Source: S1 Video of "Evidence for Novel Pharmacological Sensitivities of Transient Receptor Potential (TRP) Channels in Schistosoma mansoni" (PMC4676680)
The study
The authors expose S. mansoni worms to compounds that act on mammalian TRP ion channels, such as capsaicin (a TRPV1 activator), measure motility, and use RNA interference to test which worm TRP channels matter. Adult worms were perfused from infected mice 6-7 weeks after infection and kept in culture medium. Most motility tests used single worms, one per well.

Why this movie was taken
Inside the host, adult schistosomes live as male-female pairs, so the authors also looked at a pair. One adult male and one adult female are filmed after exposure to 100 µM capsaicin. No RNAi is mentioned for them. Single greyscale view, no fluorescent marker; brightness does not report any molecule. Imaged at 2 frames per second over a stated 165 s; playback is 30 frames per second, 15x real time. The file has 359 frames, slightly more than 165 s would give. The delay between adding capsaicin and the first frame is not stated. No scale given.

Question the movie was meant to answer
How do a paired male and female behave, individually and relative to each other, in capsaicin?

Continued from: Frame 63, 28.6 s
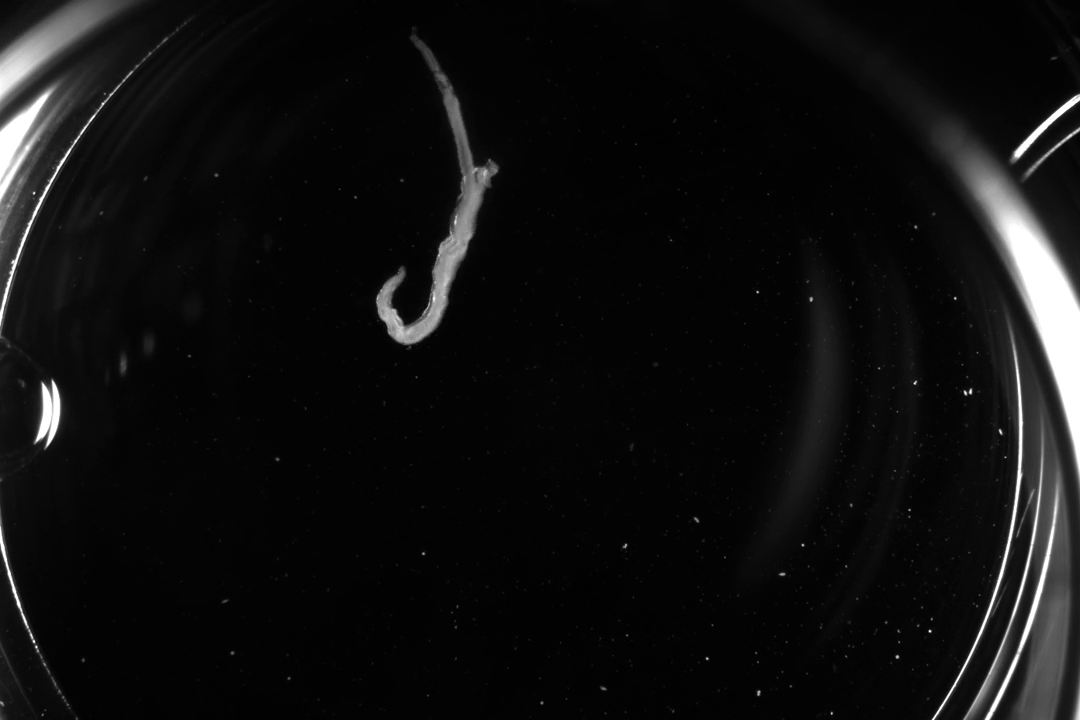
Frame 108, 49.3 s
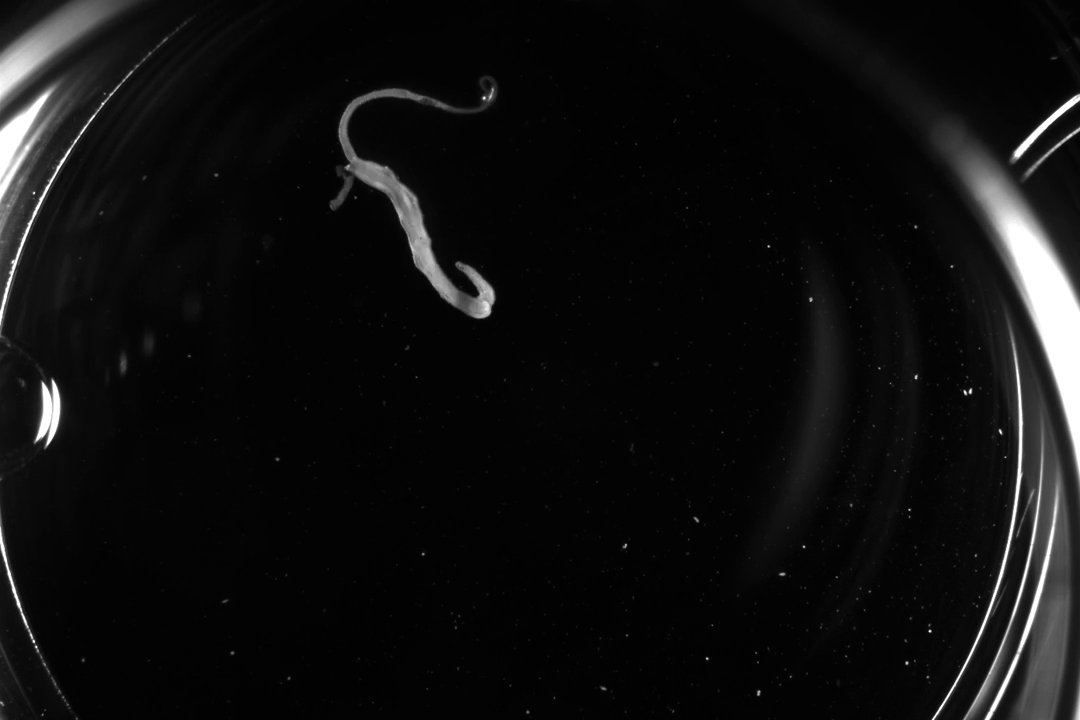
The female is now reaching out strongly while the male still holds the rest of her. Her exposed strand keeps its length at first, then from about 38 s grows to about half again as long, thinner, with a curled tip. A dark patch, perhaps gut content, lies farther from both her tip and the male, so the strand is stretching, probably by circular muscle squeezing while longitudinal muscle relaxes. Some may also slide out of the canal. Her tapering, probing end beside his head is probably her head.

The male coils almost into a ring by 34.6 s, his hook nearly reaching his front, and reopens by 38.3 s, so large bends remain reversible. A small gap reopens inside the tightest bend at 34.1-34.6 s, bridged by a strand that is probably the female, and is gone from view by 35.0 s. His re-embrace is therefore not fixed: a sharp bend can briefly part the two bodies again. Between 46.1 and 49.3 s the male's hook, his head and her curve all switch sides, which a roll of the whole pair explains best.

His head extends repeatedly, with a prong near its base that fits a ventral sucker. Yet the pair shows little net travel in a still dish, so there is no sign of effective crawling; whether capsaicin contributes is unknown.

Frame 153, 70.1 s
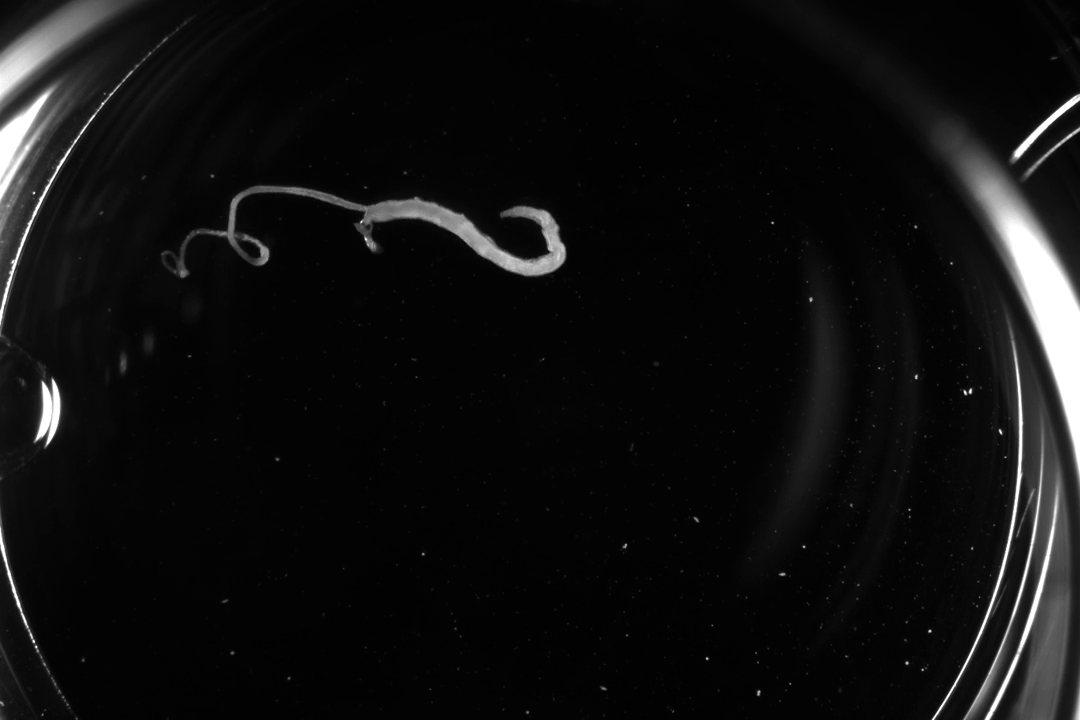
The female is now the more vigorous partner, searching widely with her free front end, while the male's canal gives up her along his front and then regains its hold. Her exposed strand first shrinks by more than a third within about 2 s, by 51.6 s, then shoots out by 56.2 s, probably by longitudinal contraction followed by circular squeezing.

From about 53 s she leaves his side behind his head, and by 61.8 s about a quarter of the way down his body, with his front standing bare beyond her. The front of the canal has therefore probably opened and let her out locally. She also folds back over him, so that at 56.2 s her strand parts from his outline only at mid-body, and at 63.1 s it loops across him. By 65.4 s she again emerges close to his head, so this release is reversible too. She then twists into coils.

By 70.1 s her exposed strand is longer than his visible body and about half again its 49.3 s length. Stretching explains part of this, but some sliding out of the canal is now likelier, because the section nearest him was still fairly thick at 63.1 s.

His hook persists while his head extends and folds. Neither worm looks paralysed, and the pair turns but travels little. Whether capsaicin drives her activity or loosens his hold remains unresolved.

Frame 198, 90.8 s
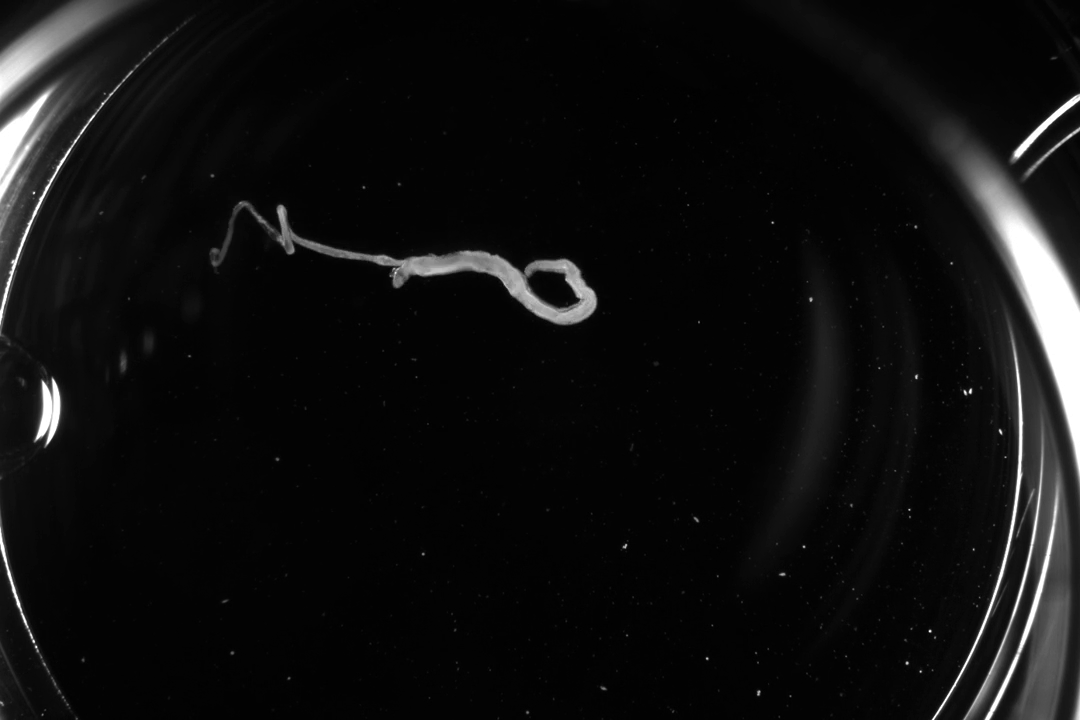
The female keeps working her free front end, but she has stopped gaining ground out of the male's canal. Her exposed strand stays about as long as at 70.1 s or slightly shorter, and no gap opens beside his body, so the slippage suspected earlier is not progressing and he probably still holds the rest of her. One loop persists from 77.0 to 83.9 s while the strand beyond it reshapes. Rings then lie side by side at 87.6 s and become a zigzag by 90.8 s, probably partly because the coils are seen edge-on. One-sided longitudinal contraction, perhaps with diagonal muscle adding twist, would produce such coils.

The male arches his front half strongly by 77.0 s, keeps it bent for several seconds, then largely straightens it. His hook closes almost to a ring at 73.7 s, opens and closes again by 90.8 s, so the two regions bend on different schedules. His head shortens late on. The pair shifts a few male body widths in the still dish, without sustained crawling. Capsaicin's role remains unresolved.

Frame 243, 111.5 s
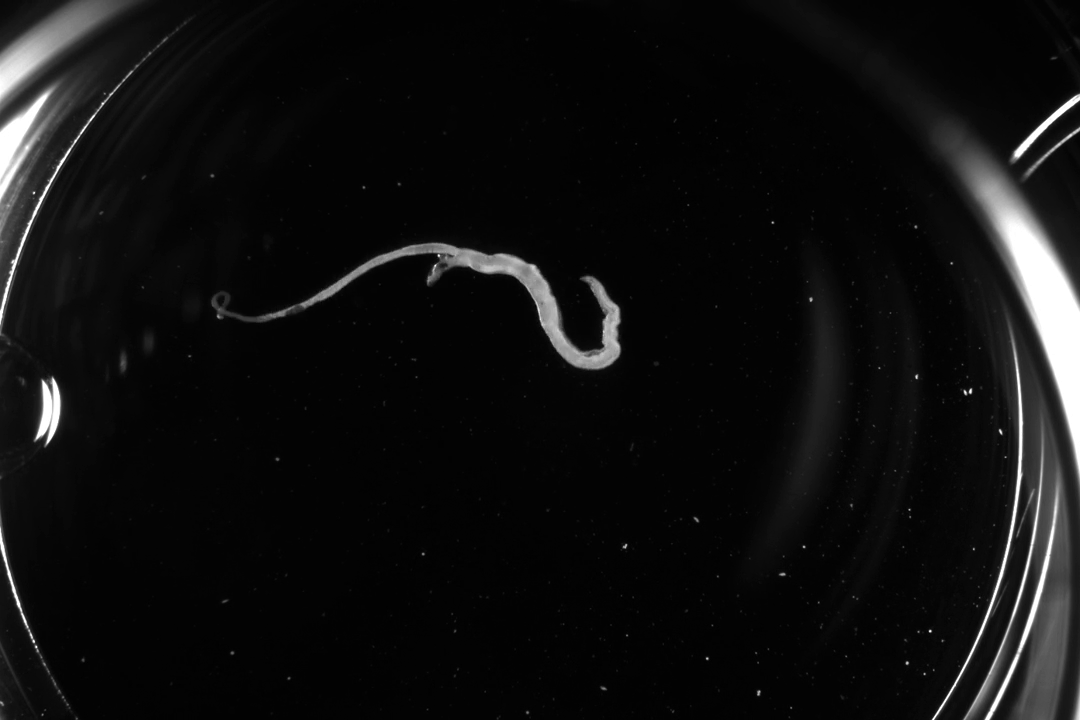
The female stops coiling and reaches out ahead of the male, still without leaving him. Her rings at 94.0 s open into one broad loop by 97.7 s, then a wide hook, and by 107.8 s a gentle wave with only the tip curled. The bends disappear from the base toward the tip, probably as one-sided longitudinal contraction gives way to more balanced tension along her body. Her exposed strand varies in length but ends no longer than at 90.8 s, and looks thicker near him. She has therefore shortened or slid back slightly; there is no sign of further escape, and no gap opens beside his body.

The male arches his front half from 97.7 s, most tightly at 104.6 s, then largely straightens it by 111.5 s. His hook opens abruptly by 97.7 s, then closes and opens again, with a crinkled outline that suggests local longitudinal shortening. His short head re-extends by 104.6 s.

Both worms still make large, reversible bends with little net travel. This repeats the earlier pattern, with no progressive paralysis or loss of hold, though capsaicin's contribution remains unknown.

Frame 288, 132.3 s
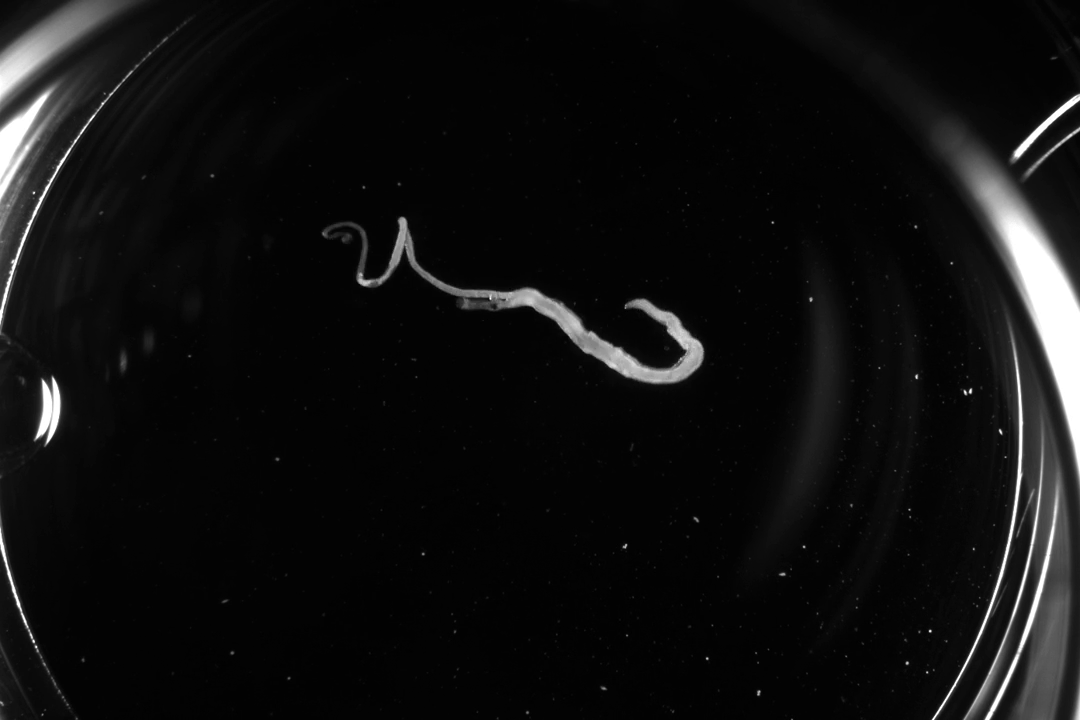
The pair slips slowly tail-first, with the male still holding the female's rear. In the still dish, his hooked tail moves about three to four of his body widths, and his front end follows. This is the steadiest displacement so far, but it need not be crawling. He may be hitching backward as his front half straightens, arches again at 121.7 s and re-straightens; her thrashing could also be pushing the pair, or fluid may be carrying it.

The female pulls in slightly at 115.2 s, then reaches out again. By 121.7 s the section between his body and her dark patch is about 40% longer and thinner, favouring stretch by circular muscle, although some sliding from the canal is possible. She folds sharply by 125.4 s, opens into a hook at 129.1 s and refolds by 132.3 s. Muscle therefore shortens and relaxes within seconds, though some of the sharp corners may be loops seen edge-on.

His head folds and re-extends, and his hook widens late. No clear gap opens beside him, so neither paralysis nor separation is developing; capsaicin's role remains unresolved.

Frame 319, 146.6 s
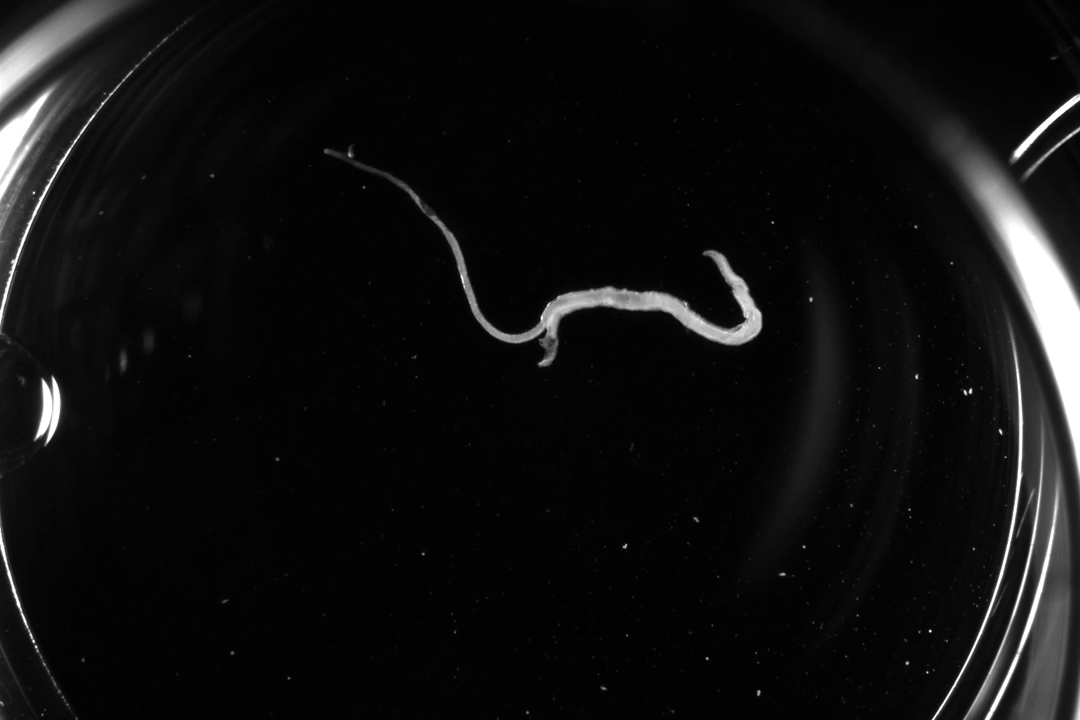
The female unfolds again into a long reach while the male keeps hold of her rear. Her exposed strand is bunched into tight loops until 139.2 s, opens into a wave by 142.0 s, curls into a wide hook, and in the last half second is thrown out almost straight as the male's body pivots the other way. Its path is about as long as at 132.3 s and her dark patch is no farther from him, so she is mainly unbending, probably as one-sided longitudinal contraction relaxes, rather than sliding out. Only her very end stays doubled back, as it was at 145.6 s. The small prong now standing near the end of the strand is therefore probably her fine front tip, rather than a sucker.

The male arches his front half and closes his hook by 139.2 s, then straightens and reopens it. At 142.0 s his hook and head both lie on the opposite side, and both are back by 144.3 s: the pair has probably rolled and returned.

The pair ends another two to three male widths tail-first, after first swinging the other way. No gap or paralysis appears, and capsaicin's role is still untested.

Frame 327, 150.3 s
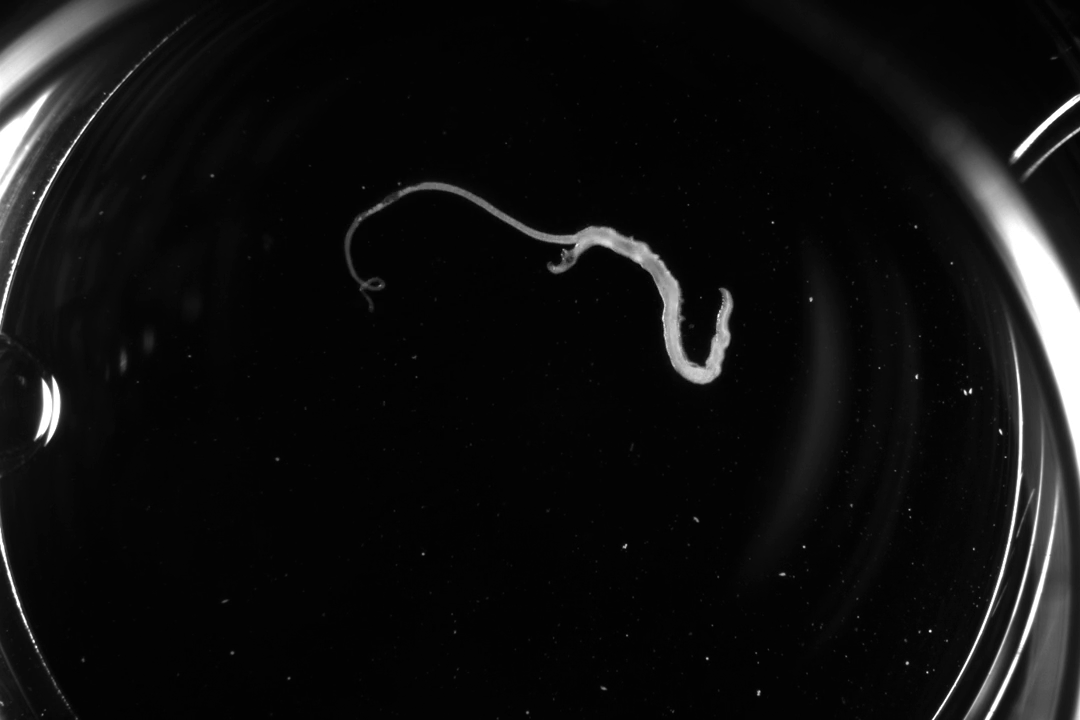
The male is now bending rhythmically while the female curls her free front end, and their union holds. He folds his rear half at mid-body by 148.4 s, opens it by 148.9 s and has folded it again by 149.3 s. One-sided longitudinal muscle is therefore probably contracting and releasing in about half a second, much too briskly for paralysis or locked contraction.

The male tilts as he bends, his head end and tail swinging in opposite directions with little net travel, so the tail-first slip does not continue. The female's front end swings against that rotation by 147.9 s. Her doubled-back end opens into a kinked hook as it does so, and then curls into a small loop that persists with some changes in shape, so her own muscle is probably driving it. The fine tip trails from this loop throughout, which confirms that the prong seen at 146.6 s was the end of her body.

Her dark patch stays about as far from him and no gap opens, so there is no clear further escape. Capsaicin's role remains unresolved.

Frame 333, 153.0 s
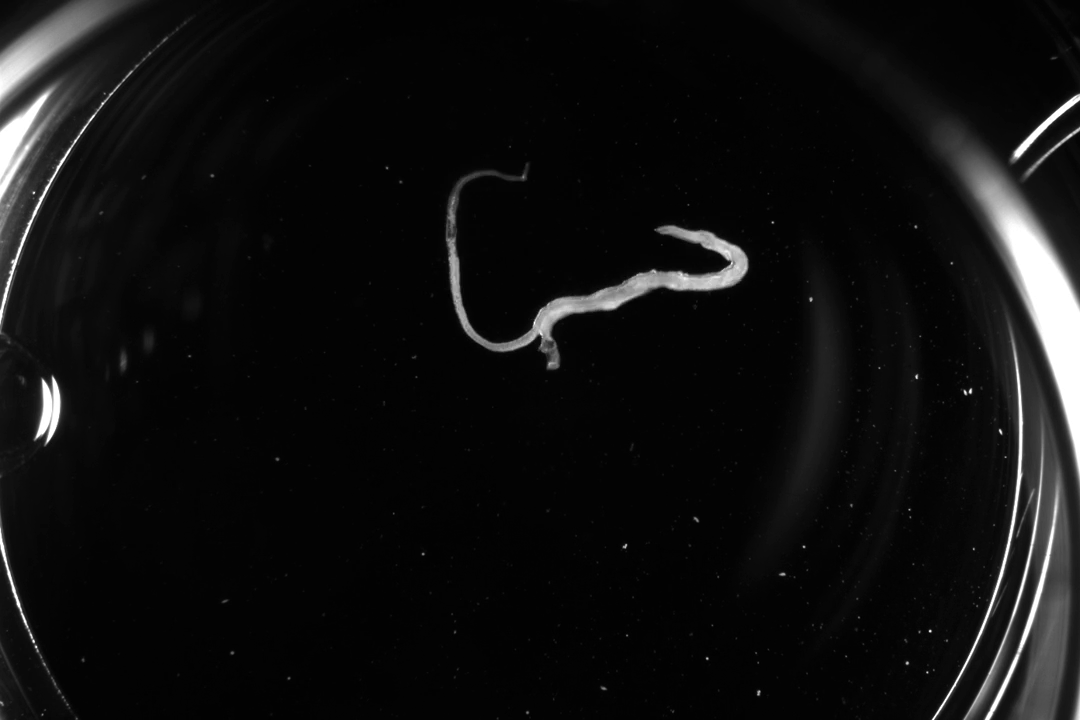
The female probably drives the fastest event here by folding her front end back toward the male, and the joined pair pivots in response. Until 152.6 s her strand changes mainly at the tip, where the small loop opens into a hook. Within the next half second her strand bends into a broad U while the male's body turns the opposite way, by roughly 50°. Her tip and his tail both swing toward the same side, while his head and her exit point drop several male widths the other way. Such folding around the junction fits strong one-sided longitudinal contraction near her base, with his body recoiling in the fluid. His own front-end muscle could contribute. His curves keep their handedness, so this is not a roll.

Beforehand, the male bends more sharply until 151.2 s, then straightens his mid-body while his tail stays hooked. The female's dark patch ends slightly nearer him and no gap opens, so even this abrupt swing does not break his hold. Capsaicin's role remains unresolved.

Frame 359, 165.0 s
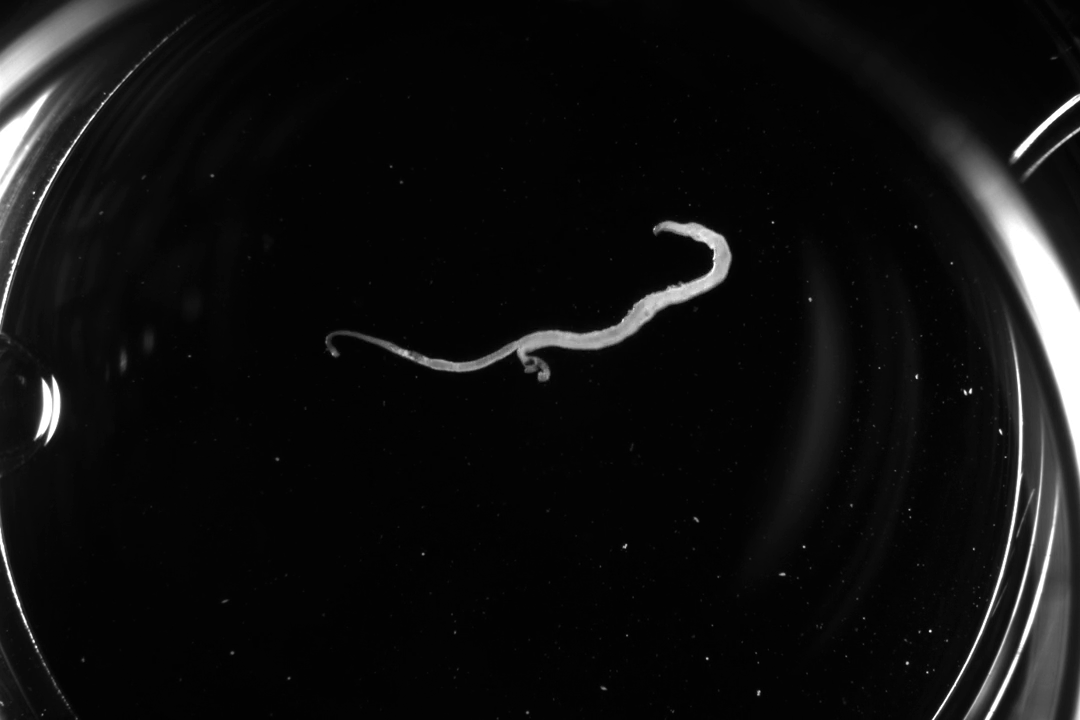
The female ends by drawing her free front end in, still held by the male. She first throws her U open into a long wave by 154.9 s and an almost straight reach by 157.2 s, then bends again near her base and shortens. By 163.2-165.0 s her exposed strand is about a third shorter than at 153.0 s. Her dark patch has moved closer to him, and the section beyond it is shorter too, so longitudinal contraction is likelier than sliding into the canal alone.

The male kinks sharply at mid-body and hook at 154.9 s, then unbends into a broad curve. His head extends at 163.2 s and curls by 165.0 s, its two end structures fitting oral and ventral suckers.

Both worms therefore remain mobile and joined throughout. Other work reports that capsaicin makes adult S. mansoni dramatically hyperactive and rapidly separates pairs, and that the hyperactivity needs a worm TRPA1-like channel [PMC5963811]. This pair stays restless but only partly parted, and without a baseline it cannot show whether the drug drives either.

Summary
A schistosome pair combines two independently moving muscular bodies with a mechanical hold: the male's ventral canal encloses the female, while longitudinal, circular and diagonal muscle bends and stretches each worm. At 0 s the female's presumed front end was already outside the canal. From 0.5 s a loop of her mid-body stood away from the male, with contact on both sides; it bowed out again at 19.8-20.7 s and was gone by 23.1 s, probably because his canal folded closed around her. A gap reopened briefly in a tight bend at 34.6 s, and at about 53-62 s the front of the canal let her out as far as a quarter of the way down his body before she again emerged at his head by 65.4 s.

From about 38 s she lengthened her exposed part, contracted it by more than a third within about 2 s (49.3-51.6 s), then searched and coiled widely by 70.1 s, probably by stretching plus some sliding. She then alternated between coiling and reaching without clear further escape, and shortened by 165.0 s. The male repeatedly arched and straightened, sometimes within half a second (148.4-149.3 s), while his tail mostly stayed hooked. From about 80 s the joined pair slipped tail-first by roughly a dozen male body widths until 150 s, then came part of the way back; whether this was crawling, her thrashing or fluid movement is unclear. Neither worm became paralysed and they never fully separated.

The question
The movie answers the descriptive question partly. Individually, both worms stay mobile in capsaicin: the male bends and straightens around a recurrent tail hook, and the female extends, coils and retracts her free end, often over a wider range than he does (70.1, 132.3, 165.0 s). Relative to each other, they move on different schedules yet remain joined. The male loses contact with her locally, at mid-body and later at his front, and apparently regains it each time, but her front end stays out to the last frame. Other work reports hyperactivity and rapid separation of pairs in capsaicin [PMC5963811]; this pair is restless and partly parted, but separation is not completed here.

It does not show whether capsaicin causes any of this. There is one pair, no untreated or vehicle control, and no known exposure time. It also cannot identify a target channel.

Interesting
1. The male may control his canal segment by segment. Her loop opened and closed at mid-body (0.5-23.1 s, and briefly at 34.6 s), and the front segment released and regained her (53-65 s) while he held her farther back. Fairly sure of the openings and closures, less of their cause, since buckling, slack or her own pulling could contribute. Test: film the ventral side at high magnification and track canal edges in drugged and vehicle-treated pairs.

2. The female may reach mainly by stretching. By 121.7 s the section between the male and her dark patch had grown longer and thinner, suggesting circular muscle squeezing. Fairly sure that she stretches; the patch may be gut content that itself moves. Test: attach surface beads to separate stretch from sliding out of the canal.

3. The male's tail hook may reflect higher resting muscle tone or separate nervous control. It recurred while his front half straightened (132.3, 165.0 s). Sure of the pattern, unsure of its cause or any link to the drug. Test: compare regional curvature before drug, during exposure and after washout, with and without TRPA1 RNAi.

